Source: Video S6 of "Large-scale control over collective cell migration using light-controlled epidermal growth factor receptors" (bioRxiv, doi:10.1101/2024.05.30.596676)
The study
The authors use OptoEGFR, a membrane-anchored fusion of the EGF receptor's intracellular domains to a module that clusters under 450 nm blue light, and ask how patterned light affects the movement of cell sheets.

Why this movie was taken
It tests whether an effect of light on one tissue can be passed to another across a physical break. Two identical tissues of human RPE-1 cells (retinal pigment epithelial line) expressing OptoEGFR were seeded 300 µm apart, with edges free to expand. Only the right one (labelled "Illuminated tissue") receives 450 nm light, throughout; the left one ("neighboring tissue") is kept unlit. Both are in one field, in greyscale; the paper images such tissues by the FusionRed tag on OptoEGFR, though the caption does not name the channel. The clock shows hh:mm after stimulation, from 00:00 to 03:50, about 10 min per frame. Scale bar 500 µm.

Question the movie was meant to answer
Does lighting one tissue alter the edges of its unlit neighbour, and do the neighbour's near and far edges behave alike or differently?

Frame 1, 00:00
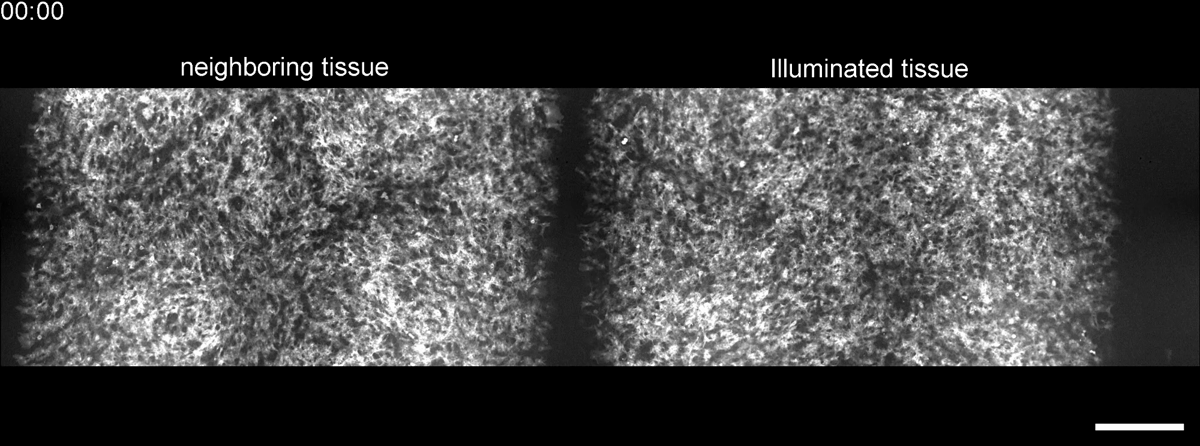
Two sheets of RPE-1 cells lie side by side, each about 3 mm wide with two free edges. At such edges, cells normally extend lamellipodia into open space and draw followers outward through adhesion and crowding. RPE-1 cells are only loosely cohesive, and here the margins are ragged, most of all at the lit sheet's gap-facing edge, where single cells and thin processes stand well ahead of the dense tissue. The gap between leading cells measures roughly 220–260 µm at most heights, a little less than the seeded 300, so both sheets had probably begun spreading before the clock started.

Blue light clusters OptoEGFR so its kinase domains can phosphorylate one another; EGFR signalling typically drives Ras/Erk and PI3K, which promote protrusion and motility. OptoEGFR carries only the receptor's intracellular domains, so it should not sense ligand, but the cells' endogenous EGFR could. With no cells bridging the gap, any influence on the unlit sheet would have to travel through medium or substrate, for instance as shed EGFR ligand, or as stray light. The neighbour's far edge, some 3 mm away, is its internal comparison.

At time zero the sheets look alike: dense, confluent interiors with patchy signal, presumably uneven OptoEGFR level and cell packing, and dimmer, probably thinner or sparser margins. This is the baseline; no response can be read yet.

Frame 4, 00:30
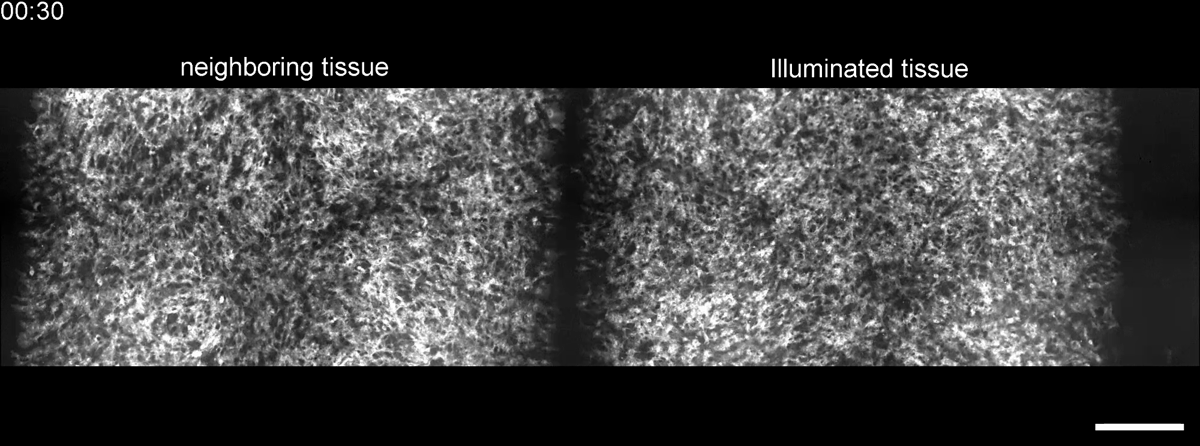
Both sheets are already spreading from both of their free edges. Over 30 min the illuminated sheet's outer margin advances about 16 µm and its gap-facing margin about 10 µm, with front cells stretching thin processes into open space. Because the edges of each sheet move in opposite directions while the interiors stay put, stage drift cannot explain this. In the lit cells, clustered OptoEGFR is probably adding to protrusion mainly through PI3K: in a companion movie of the same cells, a PI3K inhibitor blocked light-driven gathering whereas a MEK inhibitor did not. Dark spaces among the leading cells suggest that they advance as loosely connected individuals.

The unlit neighbour spreads too. Its near edge moves about 10 µm into the gap and its far edge some 12–15 µm the other way, similar to each other and close to the lit sheet's advance. Edge release alone therefore sets cells moving, and neither a clear effect of light nor a relayed signal can be read after 30 min. The gap has narrowed only to around 200–240 µm, and cells do not yet bridge it.

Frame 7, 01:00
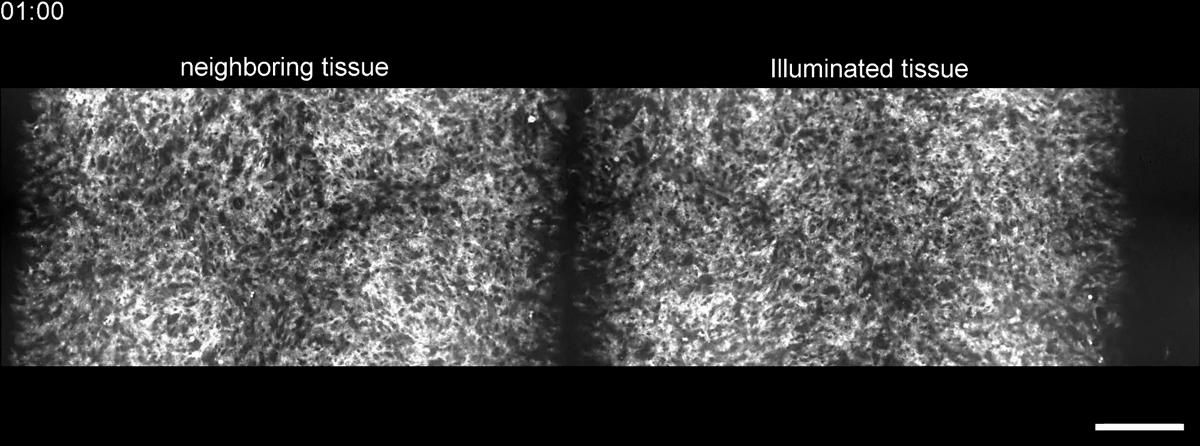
The illuminated sheet keeps spreading, and its movement remains concentrated in the margins. On its outer side, leading cells stretch fine processes outward and advance roughly 20–25 µm in this half hour. The front is uneven: a compact group at its lower end sits well behind the rest, yet it also moves outward, by about 17 µm. That fits loosely coupled RPE-1 cells moving at somewhat different paces rather than one tightly connected sheet. The interior keeps its patchy pattern, so no deep flow is apparent yet.

The unlit neighbour is spreading as well, from both sides. Its near-edge cells advance about 20 µm toward the gap and its far-edge cells about 11 µm into open space; over the full hour the two edges have moved a similar distance, about 25–30 µm. The lit outer edge has now gone further, about 40 µm, the first hint that light speeds outgrowth. Across the gap, front cells look sparser and dimmer, probably because they are thinning and drawing apart, and the gap narrows by about 30 µm to around 170–210 µm.

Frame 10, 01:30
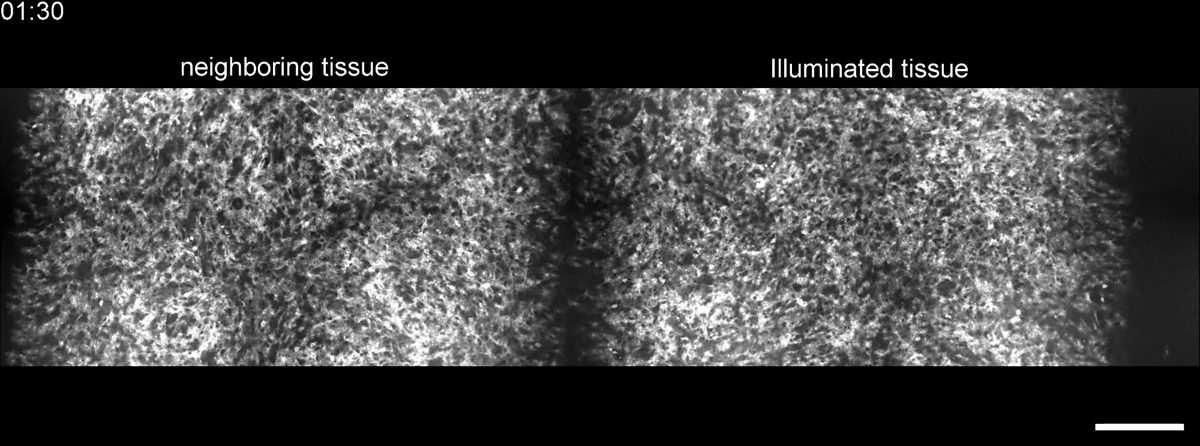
The illuminated sheet is still spreading after 90 min of light, consistent with sustained OptoEGFR signalling. Its outer cells move roughly another 20 µm into open space, with a few scouts ahead of the main front. Its gap-facing cells draw apart and extend into the gap, but that front gains less than 10 µm on average.

In the unlit neighbour, both edges advance at about the same pace. Near-edge cells creep some 10–15 µm toward the illuminated tissue and their front gains about 17 µm; far-edge cells move outward by about the same amount, and the far front gains about 18 µm. The dense tissue behind both margins holds its pattern. An edge facing lit tissue and one 3 mm away from it behave alike, which is what ordinary spreading predicts and gives no sign of a diffusible ligand or stray light acting across the gap.

One bright rounded cell at the neighbour's near margin becomes a pair within 10 min and spreads as two cells by the next frame, so it very probably divided. The facing fronts remain apart, about 140–190 µm at most heights, though scouts come within tens of micrometres in places.

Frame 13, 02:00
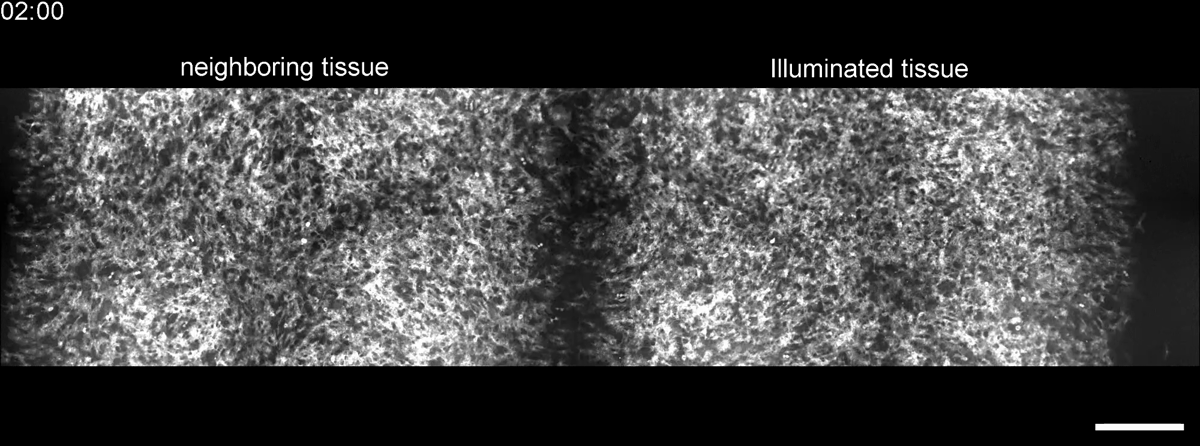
The illuminated sheet keeps expanding: leading cells on its outer side advance another 20–26 µm or so, with fine processes ahead of the front. This steady pace at two hours suggests that sustained light keeps OptoEGFR signalling and protrusion active, with no obvious adaptation.

Around the gap, both facing margins become sparser and more streaked, as elongated cells stretch toward each other and leave dark spaces behind them. At most heights the fronts still stand about 110–165 µm apart, but scouts have come so close in places that occasional contact cannot be excluded, so later near-edge changes may no longer be purely relayed across open space.

The unlit neighbour's interior stays put. Landmarks there barely shift while cells change shape locally, which argues against stage drift and against tissue-wide flow reaching this deep. Two bright cells there round up, perhaps preparing to divide or dying. Its margins, however, keep spreading: the far front moves about 15–20 µm outward and its cells line up along the direction of travel, while the near front gains about 16 µm. Over two hours both unlit edges have advanced about 60 µm, against 80–90 µm at the lit outer edge. So light probably speeds the sheet that receives it, whereas the neighbour shows no bias toward its lit side.

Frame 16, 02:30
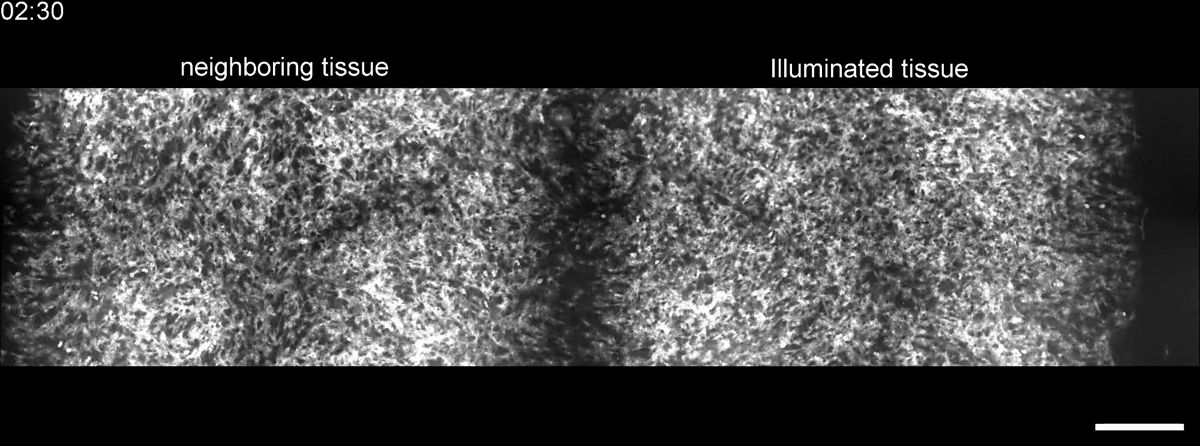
The illuminated sheet keeps spreading under sustained OptoEGFR activation: its outer front advances roughly another 20 µm, much the same pace as before. Behind that front the cells form a broader, dimmer band with long processes lying along the direction of travel. Leaders are probably pulling away faster than followers fill in, stretching and thinning the margin.

The unlit neighbour's near-edge cells also look more elongated toward the gap, with dark spaces opening between them; their front gains about 15 µm, while traceable cells just behind move only about 10 µm or less. The dense tissue farther back holds its pattern. Sparse cells are entering the gap from both sides, leaving about 75–115 µm open at most heights and possible contacts in a few places, so a diffusible ligand is harder to isolate.

The far edge advances at a similar pace, about 14 µm, and its leading cells reach the field border over a tenth or more of its height, so its true advance is beginning to be underestimated. Both unlit edges are still spreading alike. Deep in the neighbour, one rounded cell splits into a close pair and has flattened by 02:30, very probably a completed division, so cells keep cycling while the margins move.

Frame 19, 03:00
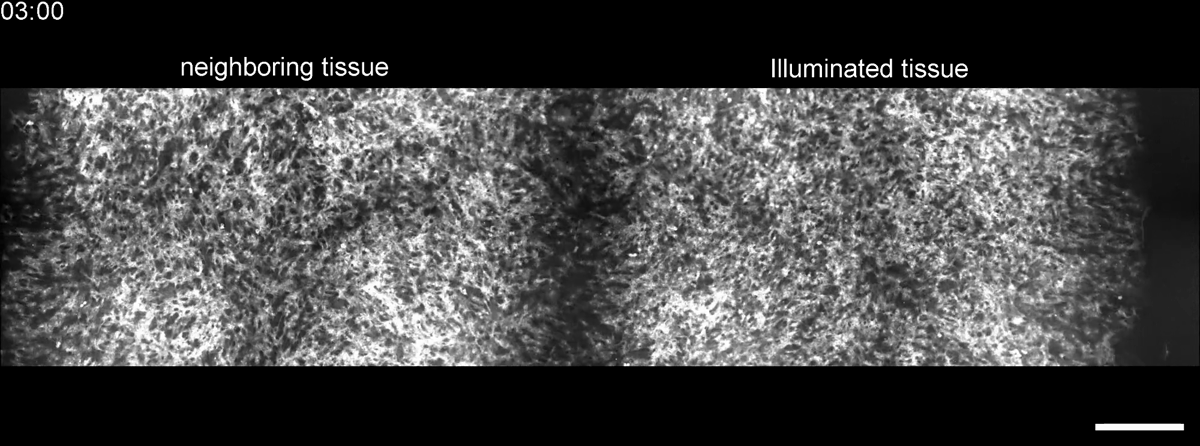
The illuminated sheet is still spreading three hours into stimulation. Its outer leaders advance roughly 15–25 µm, about the earlier pace, and cells behind them stay drawn out along the direction of travel. Well inside the lit tissue, bright and dark patches keep their places to within a few micrometres, though individual cells change shape. OptoEGFR is presumably active there too, so clustering alone does not produce net transport. Probably only cells beside free space can turn protrusion, likely through PI3K and actin, into outward movement, while crowded cells block one another.

The neighbour goes on spreading from both sides while its dense interior stays put. Its near front gains about 15 µm and its far front at least 11 µm, with streaked far-edge cells now at the field border over roughly a fifth to a third of its height. After three hours the two edges have each advanced about 90 µm, so a strong relayed signal seems unlikely, though a weak one is not excluded.

Cells also multiply where the sheets approach each other. Three bright rounded cells, one in each facing margin and one between them, split into close pairs and then elongate and respread within about 20–30 min, as dividing cells do. The facing fronts now seem to touch in some places.

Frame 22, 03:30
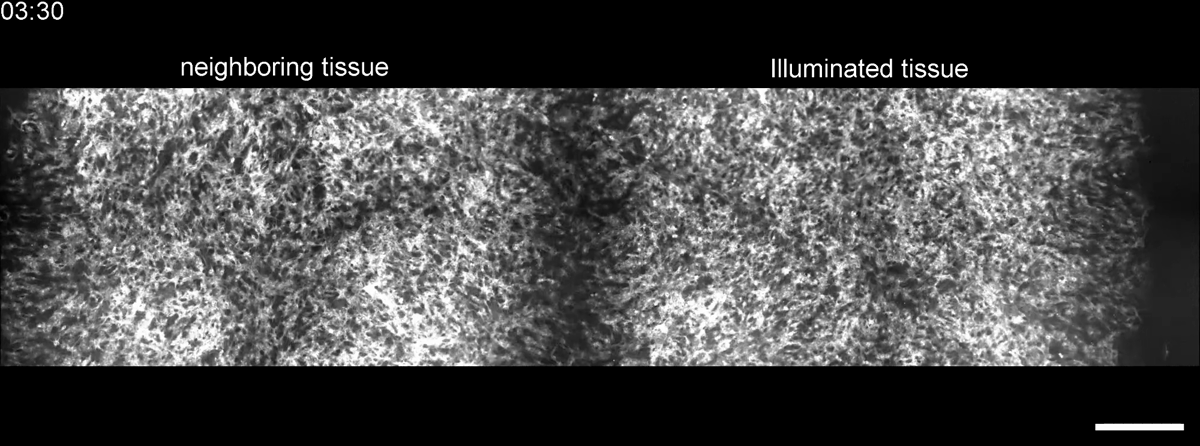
After three and a half hours of light, the illuminated sheet still expands where its cells meet free space. Its outer leaders advance perhaps 20–25 µm, with followers remaining elongated along the direction of travel, so OptoEGFR signalling probably still supports protrusion. Well inside the lit tissue, cells shift and change shape locally, but dark patches and bright clusters keep their places. The fine cell pattern there rearranges somewhat faster than inside the unlit sheet, so active cells are probably jostling more, without a shared direction.

The unlit neighbour still spreads, but less measurably. Its near-edge cells stay stretched among the dim cells filling the gap, and their front gains only about 6 µm, probably because it now meets opposing cells over up to a third of its height and is running out of space. Far-edge cells keep moving outward, by at least 13 µm. Their leaders reach the field border along a quarter to nearly half of its height, so the front can no longer be fully measured. A slower near edge at this stage therefore reflects the closing gap rather than a response to the lit tissue.

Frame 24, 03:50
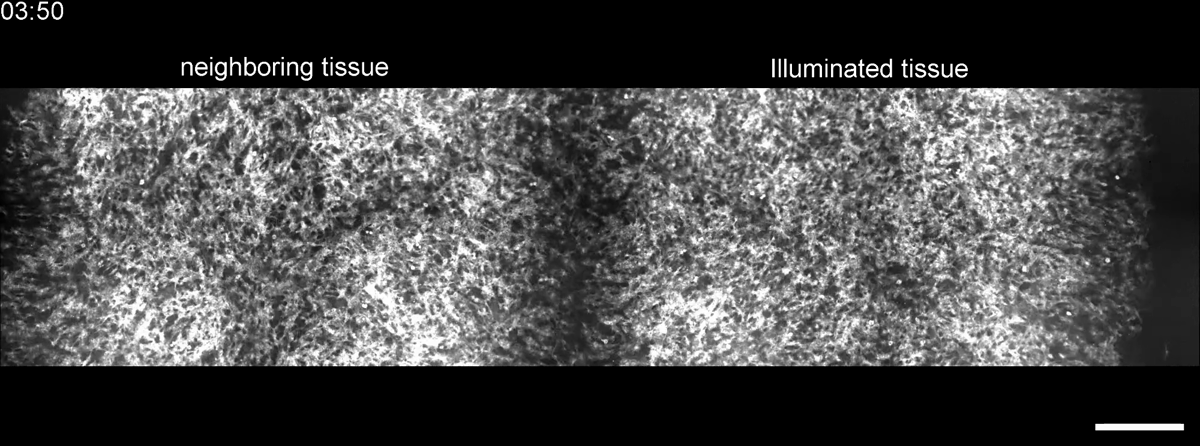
The illuminated sheet is still spreading at the end of nearly four hours of light. Its outer leaders advance perhaps another 5–10 µm in 20 min, with elongated followers behind, bringing the total since 00:00 to roughly 150–160 µm. OptoEGFR clustering therefore probably still sustains protrusion, with at most slight slowing, and displacement remains largest beside free space.

In the unlit neighbour, cells jostle and change shape, but dark openings and bright clusters deep inside keep their places to within about 10 µm. One bright round body there becomes a close pair within 10 min, possibly a division. The near-edge cells stay stretched among the sparse cells in the gap without clear further advance, and the far front has largely reached the field border. Since 00:00 both edges have advanced about the same, some 100 µm or more.

The neighbour thus behaves like a tissue spreading on its own: in a companion movie, an unlit tissue of the same cells grew outward by about 100 µm in four hours and a lit one by about 140. Light probably speeds its own tissue's outer edge by nearly half, but nothing here indicates that the effect crosses the gap.

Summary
OptoEGFR links blue light to the receptor's kinase domains, whose signalling favours protrusion. PI3K is the likelier branch: in a companion movie, a PI3K inhibitor blocked light-driven gathering of these cells and a MEK inhibitor did not. RPE-1 cells beside free space turn protrusion into outward movement, whereas crowded interior cells mostly jostle in place.

At 00:00 two dense sheets faced each other across about 220–260 µm. All four free edges then spread steadily from the first half hour. By 03:50 the lit sheet's outer front had advanced roughly 150–160 µm, its gap-facing front about 85–90 µm, and the unlit neighbour's near and far fronts about 100 µm each. In both sheets outward movement faded over a few hundred micrometres behind the front, and interior patches stayed put. The facing fronts were mostly 110–165 µm apart at 02:00 and seemed to touch in places by 03:00.

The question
Both of the neighbour's edges advanced, and they behaved alike: about 25–30 µm at 01:00, 60 µm at 02:00 and 90 µm at 03:00. At 02:00, before the fronts had generally met or the far front left the field, near and far differed by 0 ± 7 µm. Later comparison is limited because the near edge runs out of space and the far front meets the field border. So I see no sign that light on one tissue passes across the break, although a small effect, or an equal one at both edges, is not excluded. A companion movie argues against the latter: an isolated unlit tissue grew about 100 µm in four hours, much like this neighbour, and a lit one about 140.

Light probably did speed its own tissue, since the lit outer edge outran the unlit far edge by about 40–50%. However, the lit sheet's gap-facing edge was no faster than the unlit edges even while the gap was open. Its sparser, more ragged start or incomplete illumination near the gap could explain this.

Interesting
1. Margins thin as they spread. At the outer edges of both sheets, leading cells advance while the boundary of dense tissue stays roughly in place (00:00 versus 03:50). Leaders may outrun followers, with too little division or flow behind to replace them. Moderately sure; spreading also dims cells, and shading contributes. Test: count labelled nuclei across the margin.

2. The meeting zone stays sparse. It gains signal but remains dim at 03:50, although three rounded cells there split and respread between 02:30 and 03:00. Contact inhibition of locomotion could slow filling, or too few followers arrive. Low confidence, because shading darkens this zone. Test: track nuclei and cell polarity before and after contact.

3. Light may loosen the crowded interior. The cell pattern deep in the lit sheet rearranges faster than in the unlit sheet, without net flow, and the companion lit and unlit tissues differ the same way. Moderately sure of the difference; the two sheets could also differ in packing. Test: track interior nuclei before and after switching the light on.

4. Unlit far-edge cells align outward much like lit ones. Free space alone, or endogenous EGFR ligands, may orient them. Confident of the alignment, unsure of the cause. Test: compare unlit pairs with and without an EGFR-blocking antibody, which should spare OptoEGFR because it lacks the extracellular domain.

